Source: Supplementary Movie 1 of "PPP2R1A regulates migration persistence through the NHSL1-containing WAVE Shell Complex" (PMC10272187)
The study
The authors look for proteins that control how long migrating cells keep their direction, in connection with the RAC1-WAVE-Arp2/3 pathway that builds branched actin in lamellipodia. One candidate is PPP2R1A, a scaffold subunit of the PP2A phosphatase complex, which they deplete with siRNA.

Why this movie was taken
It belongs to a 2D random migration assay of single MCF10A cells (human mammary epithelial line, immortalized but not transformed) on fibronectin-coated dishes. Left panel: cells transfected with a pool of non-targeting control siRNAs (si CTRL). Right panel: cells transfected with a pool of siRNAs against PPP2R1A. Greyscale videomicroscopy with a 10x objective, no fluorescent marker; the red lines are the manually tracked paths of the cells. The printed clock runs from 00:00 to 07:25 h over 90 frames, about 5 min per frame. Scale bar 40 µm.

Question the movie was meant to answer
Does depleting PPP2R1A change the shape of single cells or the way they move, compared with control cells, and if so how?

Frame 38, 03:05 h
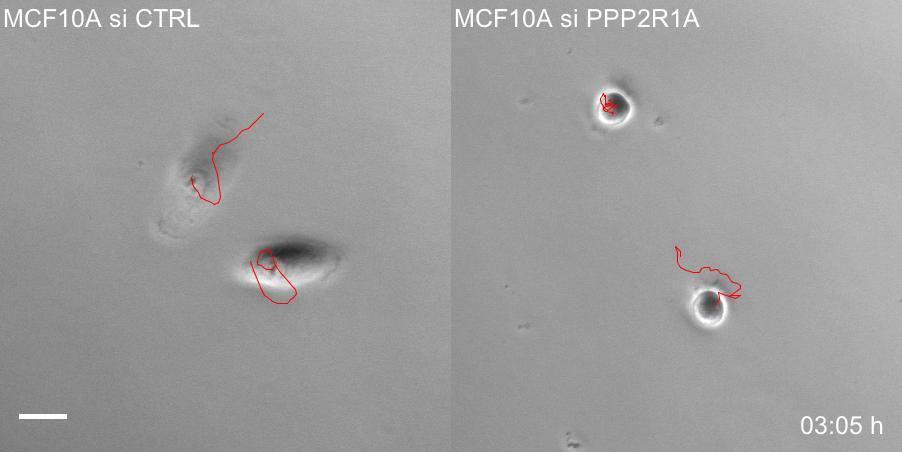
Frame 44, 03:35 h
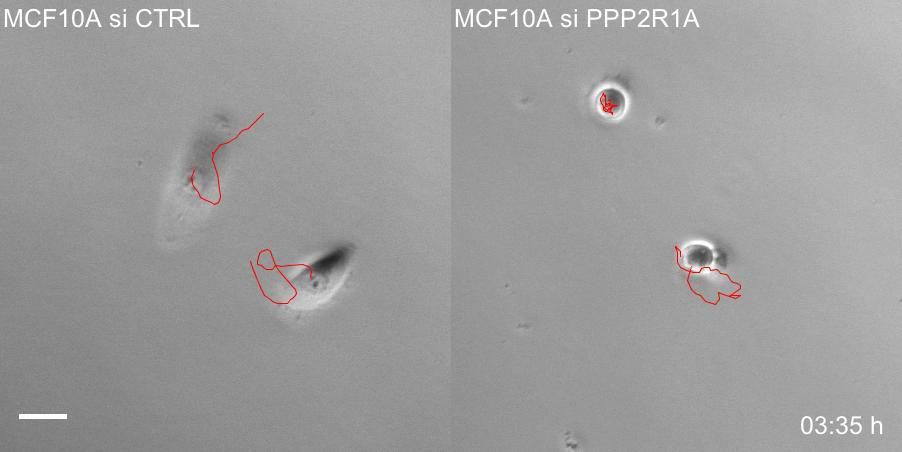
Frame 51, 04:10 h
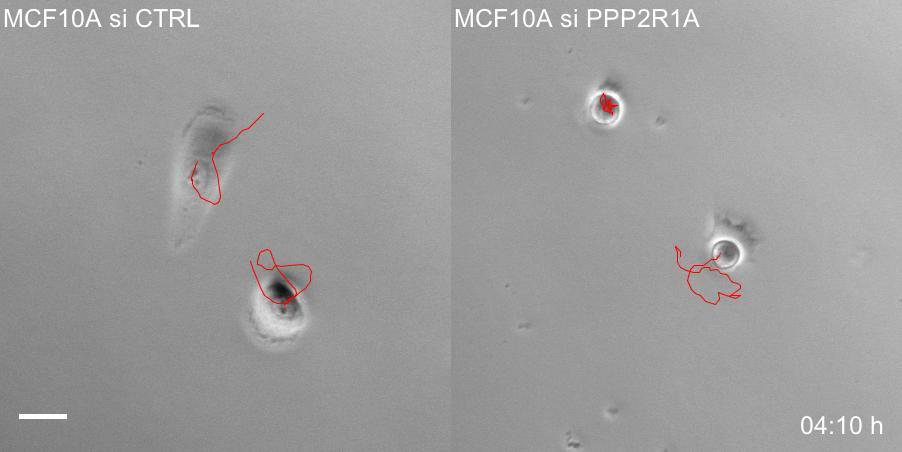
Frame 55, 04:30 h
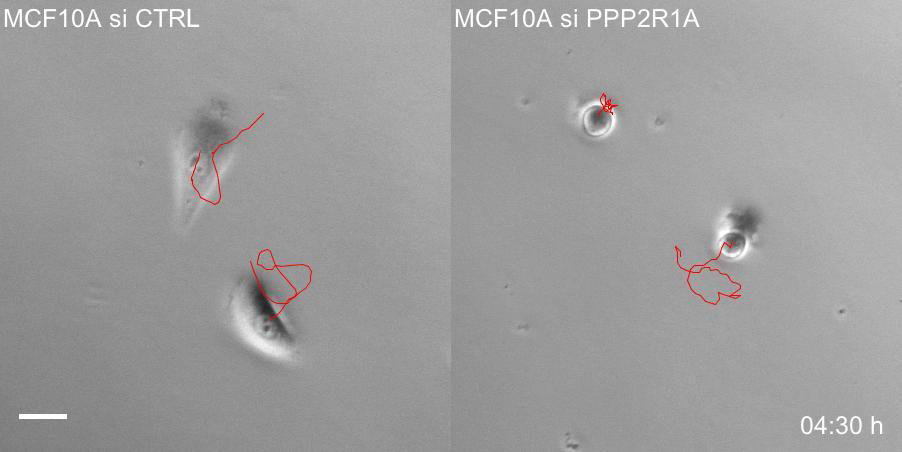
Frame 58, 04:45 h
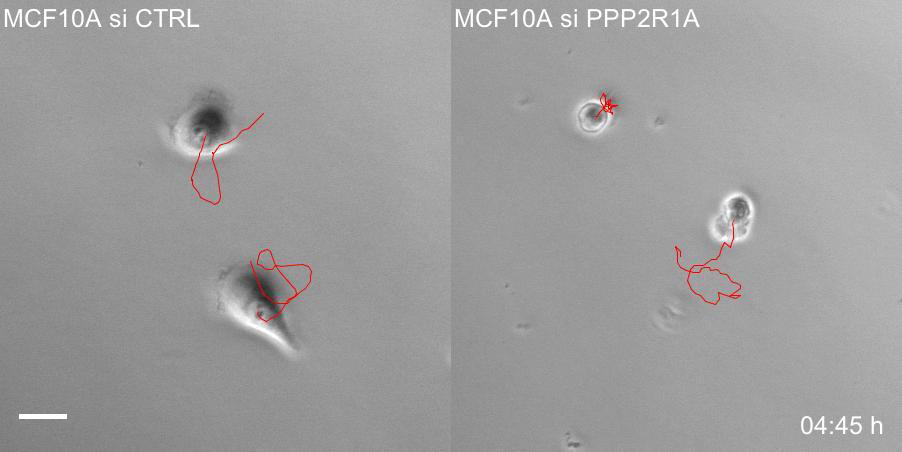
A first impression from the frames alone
The depleted cell's skirts may be used up by the body moving onto them, rather than retracting. Seen: a broad ragged skirt forms on one side, the round body steps about 14-40 µm toward it, and the skirt vanishes as the body arrives. The 02:55 skirt also lies on the side the body occupies next. Established: a persistent lamellipodium must keep polymerizing ahead of the advancing body, and the control fronts here persist while the nucleus follows. Inference: the missing step may be front renewal after one protrusion pulse, not its formation or its hold on the substrate. A skirt able to pull the body forward must bear some traction, which weakens a pure adhesion failure. This would split 'unstable protrusion' into backward collapse and consumption without renewal. Five-minute sampling and one motile depleted cell limit it.

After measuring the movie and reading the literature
Depleted cell's body moves onto its brief skirts
In one human breast cell lacking the protein PPP2R1A, the round body stepped toward the cell's short-lived skirt in 43 of 44 strong-skirt frames, but the movie is too slow to show whether the skirt was used up or partly pulled back, and control cells were not measured.

Three tests that the full claim needs are missing or negative. Front renewal was not measured in control cells. Whether a skirt edge stays fixed or withdraws cannot be decided at five-minute sampling. The one repeat, in Movie 12, showed no net advance onto skirts in three cells.

A crawling cell pushes out a thin front, grips, and brings its body forward while the front keeps growing. The first reader proposed that in a PPP2R1A-depleted cell the skirt ends because the body moves onto it and no new front replaces it.

The visible part holds in one cell. Skirts appear throughout the movie. In the stronger half of frames, the next body step points toward the skirt in 43 of 44, by 8.6 µm on average, against about zero for time-shifted controls. Neighbouring frames may show the same skirt, so these are not 44 independent events. A mis-centred tracker could fake this, but displacement across the skirt frame (+10.3 µm) and an independent tracker (+8.2 µm) agree. The nearly stationary upper cell shows a weaker effect, +2.0 µm, near the tracking limit.

The body covers at least 80% of the skirt width in 23 of 36 frames after five minutes and 31 of 36 within ten, and never steps away in the next frame. Against this, the edge withdraws more than 4 µm in 4 of 36 frames after five minutes and 7 of 36 after ten, and in three frames the body is behind its start after ten minutes (a check table). Seven of 43 frames were dropped because the edge measurement gave little or no width. When the halo reaches the old edge, overrun and withdrawal look alike. So collapse with the body standing still is rare here, but consumption without withdrawal is not shown. Grip and lack of renewal are inferences.

In Movie 12, two knockout cells and one P179R cell step toward their skirts only after stepping away by nearly as much. This is rocking over a footprint or centring jitter, and by eye one knockout skirt stands for about two hours. Frames there are ten minutes apart.

The source paper reports less developed lamellipodia and lower persistence (Fig. 1c). Figures 1 and 6 were opened; Figure 9, which accompanies Movie 12, and the supplementary information were not. Unstable protrusion with low persistence is known in MCF10A cells with inhibited Arp2/3 (PMC4072770). What remains new is the timing between skirt and body in one cell, which fits ordinary crawling with low persistence. Fast imaging of actin and adhesions in knockdown, rescue and control cells would decide the mechanism.

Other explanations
1. Mixed ending: body advances and the rest of the skirt withdraws. For: 13/36 not 80% covered after 5 min; withdrawal in 4/36 and 7/36 at 5 and 10 min. Against: edge stays or advances in most frames (median change +2.8 µm), though the halo itself can set that value. Likelihood 0.4.
2. Body rocking over a standing footprint, skirt only uncovered as the body swings away. For: 3/3 Movie 12 cells. Against in Movie 1: preceding step slightly toward the skirt (+1.7 µm). Likelihood 0.1 for Movie 1, about 0.5 for Movie 12.
3. Tracking artefact from a mis-centred ring. Against: centre-free displacement and second tracker. Likelihood 0.03 for the lower cell; not excluded for the upper cell's 2-3 µm steps or Movie 12.
4. Weak adhesion of a poorly spread cell as a contributor. For: round bright body; Arp2/3-inhibited MCF10A behave so. Against: steps toward skirts suggest some hold. Likelihood 0.4; no adhesion marker, untested.

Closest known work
Nearest, opened: PMC4072770. Arp2/3-inhibited or Arp3-silenced MCF10A lose persistent lamellipodia, show unstable lamellipodia-like protrusions over about 10 min, poor nascent adhesion and low persistence. Same cell line and phenotype class; it stresses retraction and adhesion. Left as new: only the frame-by-frame link between skirt side and next body step, in one PPP2R1A-depleted cell.
PMC10272187 (source, opened): same movie, lower persistence, less developed lamellipodia; no skirt-body timing in the parts read.
PMC8478917 (opened): NHSL1 reduces lamellipodia stability in B16-F1, scored as protrusion until retraction.
PMC7407199 (abstract only): WAVE complex loss, protrusion-adhesion balance.
PMC9033267 (abstract only): leading-edge maintenance by branched actin growth.

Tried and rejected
Whole-cell mask for skirt direction: spoiled by the red track. Manual positions from newly drawn red pixels: compression noise, steps uncorrelated with the body and no skirt effect, so neither support nor refutation. Filled-halo centroid: valid in 37/90 frames; same sign, 6/6 of the stronger frames. Control-cell segmentation too loose for a renewal measure; by eye one control front stays ahead of its nucleus over frames 48-53, about 25 min. First Movie 12 script returned nothing, lighter one worked. Movie 10 opened, not analysed.

